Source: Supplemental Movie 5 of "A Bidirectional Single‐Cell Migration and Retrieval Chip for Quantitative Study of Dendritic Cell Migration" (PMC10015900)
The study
The authors build a collagen-coated microfluidic chip in which single human dendritic cells, matured from blood monocytes, are held in V-shaped traps in a central channel (20 µm high). Narrow migration channels (standard design 5 µm wide, 4 µm high, 160 µm long) lead from both sides to open reservoirs, which can hold chemoattractant or plain medium. They follow how individual cells respond to gradients.

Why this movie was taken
It is a close view of one cell, part of the description of how individual cells behave at the narrow channels. Transmitted light is overlaid with Hoechst (blue, DNA/nucleus; spelled "Hoechest" on the label) and CellTracker Red (red, cell body). The central channel with traps is at left; one migration channel runs to the right. The chemoattractant, its side and the exact channel dimensions are not stated for this movie. No clock or scale bar is printed; the paper's assays were generally imaged every 5 min for up to 12 h, but the interval here is not confirmed.

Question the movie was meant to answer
What do the cell body and nucleus of a dendritic cell do over time near a confined channel?

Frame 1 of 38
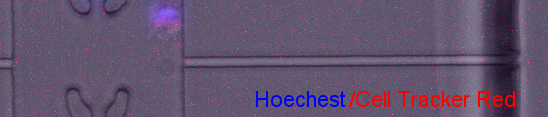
A human dendritic cell, matured from a blood monocyte, sits in the central channel beside the wall, a short way from the mouth of an empty migration channel. Mature dendritic cells normally crawl from tissue to lymph nodes, usually following CCR7 ligands such as CCL19 and CCL21. They move in amoeboid fashion: actin polymerisation pushes the front, myosin II contracts the rear, and adhesion can be weak. In the standard design they pass from a 20 µm-high space into one about 5 by 4 µm, where the cytoplasm can mould itself easily but the nucleus, the stiffest and bulkiest organelle, must deform. Labelling DNA with Hoechst and the cell body with CellTracker Red therefore lets us ask whether the cell commits to the pore, and whether the nucleus leads, lags or blocks entry.

At this moment the cell is free of the traps and unconfined. Its Hoechst-stained nucleus lies on the side away from the channel mouth, and the CellTracker-labelled cytoplasm extends on the side nearer to it. That offset suggests a polarised cell, perhaps already probing toward the opening, but one frame cannot show direction, and defocus in the tall channel blurs its true outline. A faint Hoechst signal in the nearby trap may be a second cell.

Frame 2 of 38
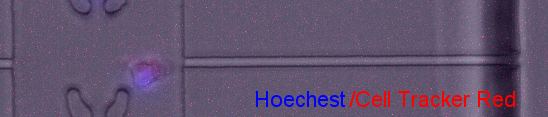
The dendritic cell has travelled more than a cell length along the central channel. It has left the side wall and now lies near the lower trap, roughly level with the migration channel's mouth but no closer to entering. If this channel has the standard 160 µm length, the step is about 25 µm, or roughly 5 µm/min at an assumed 5 min interval, plausible for amoeboid crawling. Passive drift could also contribute, since the path between frames is unseen.

The cytoplasm was on the side facing this displacement, but the Hoechst-stained nucleus now lies there, with much of the CellTracker-labelled body behind it and toward the mouth. The cell may have repolarised or rolled, or its nucleus may have moved forward; in other leukocytes the nucleus often sits near the front. Its sharper, ruffled-looking edge probably means it lies nearer focus. So far this looks like exploration, without confinement of the nucleus.

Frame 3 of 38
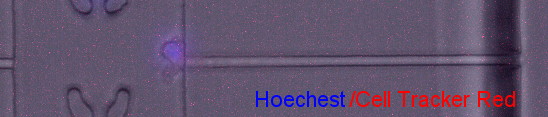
The dendritic cell has reversed toward the migration channel and now appears to be engaging its mouth. The body has moved about 18 µm, assuming a 160 µm channel, and lies against the side wall with the Hoechst-stained nucleus just beside the opening. The channel's first stretch, clear before, now looks filled and faintly stained, so a thin cytoplasmic protrusion has probably entered ahead of the nucleus, though the signal is weak.

The cell's outline narrows toward the mouth, and the nuclear signal seems to taper the same way. This fits actin-driven extension into the channel, with actomyosin contraction probably drawing the body after it. The nucleus remains in the central channel, so its passage is untested. A dim lobe lies on the other side of the mouth and could be a retracting rear or a second protrusion exploring the wall. The quick turnaround favours active searching over drift, but does not by itself show chemotaxis.

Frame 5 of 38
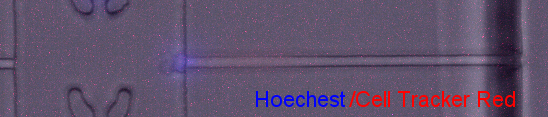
The dendritic cell has committed to the channel, and its nucleus is now starting to squeeze through the mouth. The cytoplasm went first: CellTracker signal reached roughly 40 µm into the channel while the nucleus was still compact and pressed against the entrance, then extended to about 50 µm (assuming a 160 µm channel). The Hoechst signal now straddles the entrance, with some 5 µm of it held between the channel walls and the rest still outside, so the nucleus is deforming as it enters.

The lobe on the far side of the mouth has gone, which suggests the cell withdrew a competing protrusion or rear extension and kept the one in the channel; dendritic cells elsewhere explore several openings and retract the losing protrusions (PMC7265309). Actin growth at the front probably pulls while myosin II contraction behind pushes. In other work, dendritic cells also build Arp2/3-dependent actin around the nucleus, but mainly in gaps near 2 µm, and the nucleus limits passage only below about 3 µm (PMC4796365), so a standard channel here should be a mild squeeze. The nucleus has paused only briefly, if at all.

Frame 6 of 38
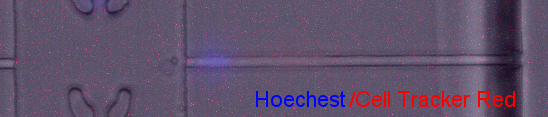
The dendritic cell has brought its whole nucleus through the mouth, so the channel deforms the nucleus but does not block entry. Within one frame the Hoechst signal moved from straddling the entrance to lying wholly between the walls. It is now drawn out to about 16 µm along the channel (assuming a 160 µm length), though blur inflates its extent. The cytoplasm still leads: its front has reached roughly 65 to 70 µm, and most of the CellTracker-labelled body lies ahead of the nucleus. Front and nucleus each advanced some 15 to 20 µm, about 3 to 4 µm/min at an assumed 5 min interval, so the nucleus is keeping pace rather than trailing.

Rear actomyosin contraction probably helped push it through, with the cytoskeleton also pulling from the front. A round body about 4 µm across, without obvious Hoechst signal, remains just outside the mouth. It may be a tail tip or shed cell fragment, or unrelated material the cell had covered.

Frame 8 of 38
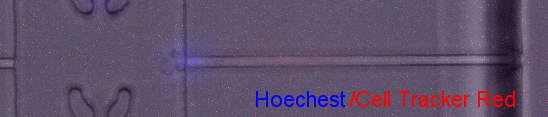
The dendritic cell has stopped carrying its nucleus inward and is now moving it back out, so passage through the mouth was reversible. The nucleus first held nearly still inside the channel, then slid back about 10 µm (assuming a 160 µm channel). Its Hoechst signal straddles the entrance again, partly re-expanded in the central channel.

The CellTracker-rich cytoplasm went on advancing while the nucleus paused, from about 70 to 78 µm, and is still near 76 µm as the nucleus backs out. A thinner, weakly stained extension ahead of it, shown by fading of the channel walls where material fills them, has probably begun to shorten, from roughly 120 to 108 µm. In this step, then, the nucleus moves back before the main body of cytoplasm does.

The small round body outside the mouth has gone and a bulge appeared at the mouth before the nucleus moved, so that body was probably a tail tip still joined to the cell. Small rounded lobes now spread outside, suggesting that the rear is forming a competing protrusion. Renewed actin growth there, or weakened rear contraction, could draw the nucleus back. Elastic recoil of the squeezed nucleus might help, but the pause makes it a less likely sole cause.

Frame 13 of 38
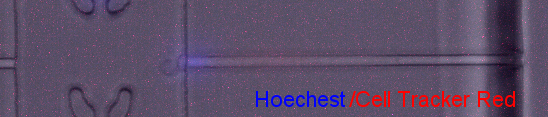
The dendritic cell has pulled its nucleus back toward the channel after letting most of it come out, so the retreat was a temporary reversal. The nucleus slipped out within about one frame and stayed for roughly three as a rounded mass up to about 9 µm across, pressed against the mouth and wider than the channel, with a few micrometres still inside. It then narrowed and re-entered over the next two frames. Most of the Hoechst signal is now between the walls, with a cap of about 3 µm still outside.

The cytoplasm in the channel reversed along with it. The edge of the CellTracker-rich stretch withdrew from about 76 to 55 µm while the nucleus was out, then advanced to about 62 µm as it came back; the thinner extension ahead retreated from roughly 108 to 86 µm and regrew to about 100 µm (assuming a 160 µm channel). The front therefore did not simply hold as a fixed anchor: the whole cell slid out and then in, with the nucleus turning slightly ahead of the cytoplasm on the way out. The rear lobes changed shape outside the mouth and shrank as the nucleus re-entered, consistent with the competing protrusion losing out and inward polarity returning. Actin growth at the front and actomyosin contraction behind probably drive this, but neither is labelled.

The pale rounded outline outside was already there before the cell arrived, so it is not part of the cell. Squeezing has not stopped the nucleus from entering again.

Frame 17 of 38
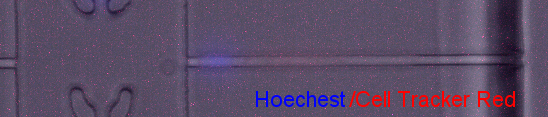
The dendritic cell has retracted its rear and now lies wholly inside the channel, the first time its body has clearly left the mouth. The nucleus first stalled and slipped back by 1 to 2 µm over about two frames, while a smooth rear cap carrying faint Hoechst signal still projected outside and lengthened to roughly 5 µm (assuming a 160 µm channel). The cap then vanished within one frame, and the nucleus moved about 6 µm inward, then a similar distance in the next step.

The first 4 to 5 µm of channel behind the nucleus now looks empty, so little cytoplasm trails it. The front advanced too, but later: the edge of the CellTracker-rich stretch stayed near 62 µm through the stall and the first inward step, then reached about 75 µm, while the thinner extension ahead now ends near 110 µm. Release of the rear therefore came before the advance of the main body of cytoplasm. This suggests that the rear grip gave way under myosin II contraction, which pushed the contents forward, perhaps with pulling from the front; neither is labelled.

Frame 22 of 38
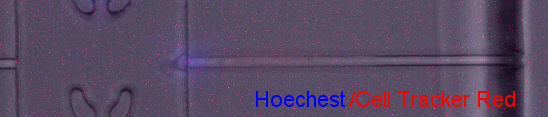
The dendritic cell has reversed a second time, and the whole cell is backing out, not just its nucleus. After holding still for about one frame, the nucleus slid back some 12 µm over the rest of the interval (assuming a 160 µm channel), fastest in the middle and slowing at the mouth. A tapered rear lobe carrying faint Hoechst signal then pushed about 5 µm into the central channel, reaching the round outline that was there before the cell.

The front retreated with it. The channel walls look sharper where no cell fills them, and that boundary has shifted steadily from roughly 110 to 90 µm deep, while the edge of the CellTracker-rich stretch drew back from about 75 to near 60 µm. Front and nucleus moved outward over the same frames, as they did in the first reversal.

This suggests a switch in polarity: actomyosin contracting the former front while actin growth builds a new leading edge outside. Nuclear recoil alone would not retract a distant front, and full confinement has not locked in the cell's direction.

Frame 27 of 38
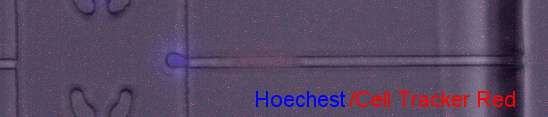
The dendritic cell has pushed its nucleus out of the channel again, but its cytoplasm has not followed, so nucleus and cell body are now drawn apart across the mouth. The nucleus left within about two frames and filled a rounded bulb protruding some 9 to 10 µm (assuming a 160 µm channel), still narrowed at the mouth. At the same time the channel just inside the mouth cleared: its walls sharpened until it looked almost as open as the empty stretch seen earlier behind the nucleus. The CellTracker-labelled cytoplasm now fills a compact plug from about 15 to 54 µm deep.

The thin extension ahead of the plug drew back from about 90 to 80 µm in the first frame and then became too faint to follow, whereas the far edge of the CellTracker-rich stretch barely moved, from just under 60 to 54 µm. Cytoplasm was therefore not simply driven out into the bulb; contraction probably gathered it into the plug while the nucleus left the other way, with elastic recoil possibly helping.

A thin tether may still join the two, or the cell may be dividing into a nucleated part and an anucleate fragment. Dendritic cells that fail to coordinate retraction can break apart in this way (PMC7265309), but no break is resolved here. The tapered lobe outside has gone and the bulb is smooth, so a new actin-rich leading edge there looks less likely.

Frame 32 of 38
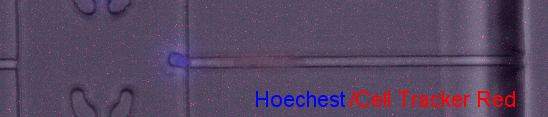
The dendritic cell has stalled with its nucleus parked outside the mouth and a compact plug of its cytoplasm still inside the channel. Over five frames, about 25 min at an assumed 5 min interval, the Hoechst-filled bulb only tilts, narrows slightly and settles back by about 1 µm at its outer edge (assuming a 160 µm channel). The plug does not shift: its far edge stays near 54 µm and its near edge near 15 µm, and the channel between it and the mouth remains almost clear.

The nucleus has neither re-entered nor come free: the bulb stays narrowed at the mouth. If a thin tether still joins the two parts, this could be a balance in which the plug holds the cell in the channel while the nucleus resists being pulled back in. If the link has broken, the nucleated part may simply have lost the front that drew it inward before. Either way, the in-and-out cycling seen earlier, with nucleus and cytoplasm moving together, has stopped. The bulb's slight shrinkage is too small to show renewed inward migration. This exit has already outlasted the first.

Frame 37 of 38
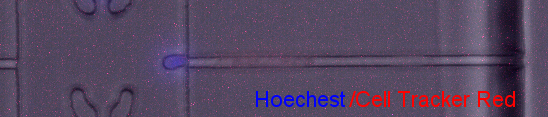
The dendritic cell has broken its stall, with its plug of cytoplasm lengthening inward and its nuclear bulb lengthening outward. For about two frames the bulb barely changed. The plug moved first: its far edge advanced about 4 µm in one frame and then a little more, from about 54 to 60 µm overall (assuming a 160 µm channel), while its near edge stayed put, so CellTracker signal spread over a longer stretch. One frame later the Hoechst-filled bulb, swinging across the mouth axis, lengthened from about 9 to 11.5 µm, with most of that gain in a single frame.

The slight shrinkage of the bulb was not sustained: the nucleus has moved further out. With the two parts extending in opposite directions, one-way movement of the cell cannot explain the change. The stretch between them is still almost clear, so they may be acting nearly independently: renewed actin growth at the inner front of the plug, and passive filling or slow crawling of the nucleated part outside. If a tether remains, relaxed contraction along it would have a similar effect. The bulb stays smooth, with no ruffled lobe ahead of the nucleus.

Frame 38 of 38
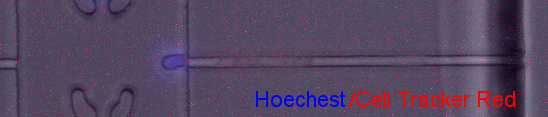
The dendritic cell is holding its stretched, straddling state, with no clear movement of either end in this last step. The tip of the Hoechst-filled bulb is slightly blunter, but its outward shift is only about 0.3 µm (assuming a 160 µm channel), too small to count as migration. The far edge of the CellTracker-rich plug stays near 60 µm. The two-ended lengthening has therefore paused, though one frame cannot show whether it has ended.

The movie closes with the nucleus outside and the main cytoplasm lodged inside, across a nearly clear stretch of channel; whether a thin link survives is not resolved. Since this nucleus entered twice and left twice, its size alone does not bar passage, in line with other work in which the dendritic cell nucleus limits passage only below about 3 µm (PMC4796365). The cell more likely lacks stable polarity, with front protrusion, wall grip and actomyosin contraction shifting in balance. Whether a weak or absent gradient underlies this indecision cannot be judged here.

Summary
A mature dendritic cell crawls by coordinating actin-driven protrusion, actomyosin contraction and wall grip, while its nucleus must deform to enter a narrow channel. Times assume 5 min per frame and distances a 160 µm channel; neither is confirmed. The cell wandered in the central channel, then engaged the mouth by about 10 min (frame 3), cytoplasm first. Its nucleus began squeezing in at 20 min (frame 5) and was inside by 25 min (frame 6). It was slipping back by 35 min (frame 8); most of it came out while the CellTracker-rich front withdrew from about 76 to 55 µm, and it had mostly re-entered by 60 min (frame 13). The whole cell cleared the mouth at 80 min (frame 17), with the front again near 75 µm, then the front and nucleus backed out together by 105 min (frame 22). By 130 min (frame 27) the nucleus was outside again, the channel just inside the mouth had cleared, and the cytoplasm formed a compact plug from about 15 to 54 µm deep. This state stalled, then the plug lengthened inward and the bulb outward, ending at 185 min (frame 38) with the two parts on either side of the mouth. Shifting polarity probably drove the reversals.

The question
The movie answers this partly. The cytoplasm enters first, and the nucleus follows, deforming as it enters and rounding or swelling as it leaves (frames 5, 6, 13, 27). Through the first exit, the re-entry and the start of the second exit, nucleus and cytoplasmic front moved in and out largely together, the front turning at the same time or up to about two frames later (frames 6–22). They separated only in the final exit, when the nucleus stayed outside and the cytoplasmic plug stayed in the channel (frames 24–38). Nuclear entry is therefore possible and reversible, and does not guarantee transit; the cell never reached the far reservoir. A fainter, thin extension ahead of the main CellTracker signal makes the true tip uncertain. With one cell, no known gradient and no force or cytoskeletal label, the movie cannot show why it turned back.

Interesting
1. From frame 24 the CellTracker plug is separated from the Hoechst-filled bulb by about 12 µm of channel that looks almost as clear as an empty one, and the plug lengthens inward one frame before the bulb lengthens outward (frames 35–36). A thin tether may join them, or the cell may have split, leaving an anucleate fragment; dendritic cells with faulty retraction do fragment into motile pieces (PMC7265309). Confidence: high for the gap, low for splitting. Test with a membrane label, confocal imaging and photobleaching across the gap.

2. Nucleus and cytoplasmic front reversed together for nearly 20 frames, the front at the same time or slightly after the nucleus. This points to whole-cell polarity switches, perhaps starting at the rear, rather than a nucleus springing back from a fixed front. Confidence: moderate for the coupling, low for the cause. Test with actin and myosin reporters, faster imaging, and Arp2/3 or ROCK inhibition.

3. The nucleus re-entered after exiting, then moved out again and stayed outside through the final 15 or so frames. In other work the dendritic cell nucleus limits passage only below about 3 µm (PMC4796365), so a standard channel should not block it; loss of its link to the front, or lack of a cue, may matter more. Confidence: low. Test many cells with and without CCL19, comparing channel widths and lamin depletion.

